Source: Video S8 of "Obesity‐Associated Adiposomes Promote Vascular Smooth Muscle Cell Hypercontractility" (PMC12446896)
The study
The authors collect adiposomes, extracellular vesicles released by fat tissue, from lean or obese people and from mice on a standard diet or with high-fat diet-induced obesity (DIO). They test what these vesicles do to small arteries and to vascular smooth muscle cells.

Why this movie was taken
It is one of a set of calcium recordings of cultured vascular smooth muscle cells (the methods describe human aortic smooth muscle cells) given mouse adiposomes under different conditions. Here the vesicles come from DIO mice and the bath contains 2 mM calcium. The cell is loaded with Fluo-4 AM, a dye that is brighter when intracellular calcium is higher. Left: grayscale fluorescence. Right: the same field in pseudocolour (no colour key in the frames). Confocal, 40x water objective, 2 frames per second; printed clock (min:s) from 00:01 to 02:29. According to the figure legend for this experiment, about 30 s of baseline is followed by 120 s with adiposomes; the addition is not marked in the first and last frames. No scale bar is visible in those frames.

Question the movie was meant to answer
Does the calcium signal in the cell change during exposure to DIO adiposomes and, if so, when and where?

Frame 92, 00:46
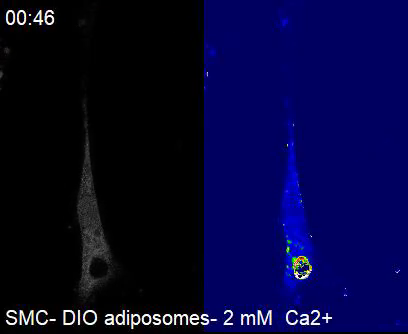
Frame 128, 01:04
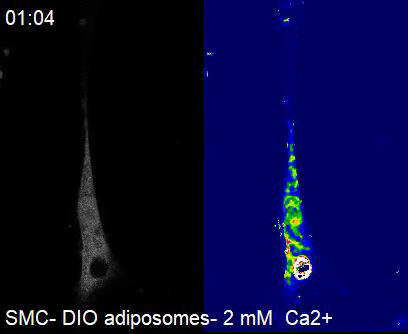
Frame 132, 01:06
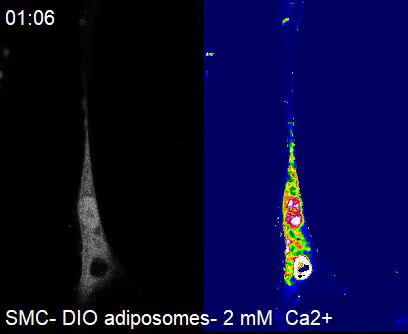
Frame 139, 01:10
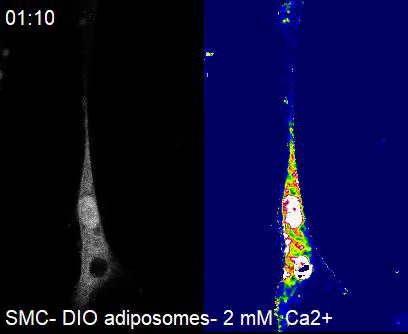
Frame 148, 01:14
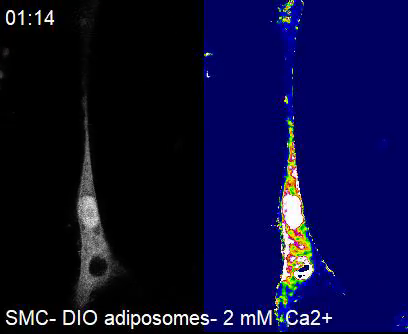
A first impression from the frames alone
After a long quiet interval, one near-synchronous slow transient with no resolved wave. The frames show flat Fluo-4 until about 01:01, some 30 s past the nominal addition. Brightening then appears across the body and process base within about a second, builds over more than 15 s, and gives no oscillation or second event. Many Gq agonists instead give a fast spike or wave, often followed by oscillations. A threshold-like onset followed by sustained supply would fit distributed entry, for example after vesicles accumulate or fuse, or after depolarisation. That mechanism is inference. Spontaneous activity or delayed handling stress would look the same, since the addition is unmarked.

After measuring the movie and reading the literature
Delayed, near-simultaneous calcium rise in a muscle cell
In one smooth muscle cell, about 35 seconds after a focus jolt that may mark the addition of fat-derived vesicles, calcium dye brightened along the whole cell body almost at once, climbed in a fast then a slow step, and faded without repeating.

The mechanism proposed by the first reader cannot be tested with these movies: there is no vehicle control, no marked addition, no blocker, and one cell per condition. What can be checked is the observation, and it holds in this one cell.

Over frames 90-118 body and nucleus are flat (7). The rise starts at frame 124.9, about 62.7 s (17). Nine segments along about 200 pixels reach half of the fast rise within one frame, 0.5 s, without a steady gradient (17). A delay imposed on the same data was recovered even at one frame per 150 pixels, so the test could have found a wave of that speed or slower (38). The onset itself leads in the lower body by 0.66 frame (95% interval 0.17-1.29; 38), so "near-synchronous" is right and "simultaneous" is not.

Two corrections. The addition may be visible: at frame 57 thin parts lose 31% in 2 s and off-cell specks dim, as a bath or focus jolt would do (16, 22, 38). The lag is then 35 s. A smaller step at frame 80 leaves 23 s possible. And "slow" hides a climb of a few seconds followed by a ramp to 81 s. The ramp overlaps widening of the cell (17), so part of it at the edges is geometry.

The signal is real. The nucleus rises 4.4-fold, nearby cytoplasm a little over twofold, and off-cell specks do not follow (7, 22, 28).

Repeats are weaker than they look. Both other movies with obesity-type vesicles and calcium brighten late (79% and 74% in 5 s, S8 81%), and 3 of 3 comparison movies do not (1-4%; 38). But in S9 an object off the cell follows the same curve with correlation 1.00 (22), and the sharp fall is equal in thin and thick parts (38). In S5 some off-cell particles rise with the cell while others fall (22, 28), and its focus steps do not mark the addition uniquely (38). Neither is a clean repeat.

External calcium is supported by one zero-calcium cell and the paper's group data. Late vesicle arrival, slow build-up in the cell, and a chance transient all remain. Methods also say cells were moved to calcium-free buffer after loading (35), so when calcium was added needs stating.

The paper reports the response and, in Fig 5E, plots a lag and common rise for human vesicles (29). Fig 8H shows staggered events instead (36). Fig S5, which covers this movie, could not be opened (13, 39). Plotted durations near 1.5 s and 0.6 Hz for human vesicles (11) do not resemble events of tens of seconds. This is an already reported response with an unmeasured delay.

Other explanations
1) Late vesicle arrival by mixing or diffusion, then prompt action: about 35%; explains a variable lag with no new biology. Slow build-up in the cell (depolarisation, ROS): about 30%. Nothing here separates them.
2) Spontaneous or handling-evoked transient: about 20%. For: no vehicle movie, one cell each. Against: late rises in S5 and S9, none in S4, S7, S10 (38).
3) Calcium re-addition: Methods put cells in Ca2+-free buffer after loading (10, 35), legends give calcium-containing solution during exposure. About 10% as sole cause. Against: the lean and standard-diet cells in 2 mM Ca2+ show no such rise (2 of 2; 38).
4) Focus or gain artefact as main cause in S8: under 5% (28), though it contributes at margins. In S9 it is live: an object well off the cell rises 6x along the same curve (correlation 1.00; 22), and the sharp fall at frame 182 is -27% in both thin and thick parts (38). An out-of-plane cell fragment is not excluded. In S5 two off-cell particles rise about 2.6-3x with the cell while two others fall (22, 28), so a field-wide gain change alone does not explain it but focus may contribute.
5) Fast release wave: the lower body leads by about 0.3 s (38), within what 2 frames/s can hide.

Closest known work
PMC12446896 (source, opened: passages, Figs 5 and 8, supplement text): same vesicle type, cells and dye; Fig 5E plots a lag followed by a common rise. Left as new: only the measured numbers for this one cell (lag, spread, two-phase rise).
PMC10573706 (opened, calcium passages; 31): nearest independent paper. Vesicles from subarachnoid haemorrhage patients raise calcium in C2C12 cells, partly from outside (EGTA). Same: vesicle-evoked, partly external calcium. Differs: described as immediate, other vesicles, a myoblast line.
PMC12964245 (opened, keyword passages only; 30): hydrogen gas evokes calcium transients via TRPC4 entry; analogy only.
PMC11942416 (not opened; listing in 24): systemic sclerosis vesicles on endothelial and smooth muscle cells.
Eight searches (24-27, 32-34, 37), titles and abstracts only: I saw no measured lag for vesicle-evoked calcium in vascular smooth muscle, which is weak evidence of absence.

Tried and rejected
Axial wave search with bootstrap and an imposed-delay control: no gradient in half-rise, a 0.3 s lower-body lead in onset (14, 17, 38). Gain as the cause in S8: rejected (22, 28). S9 as a clean repeat: rejected (22, 28, 38). Focus steps as addition marks in all movies: holds for S8 only; ambiguous in S5, weak in S9 (38). S7 has 34 near-identical frames in short runs (17), so its small steps are not interpreted. Speed in micrometres: no scale in the movie. Correction: an earlier draft counted nine searches; it was eight.

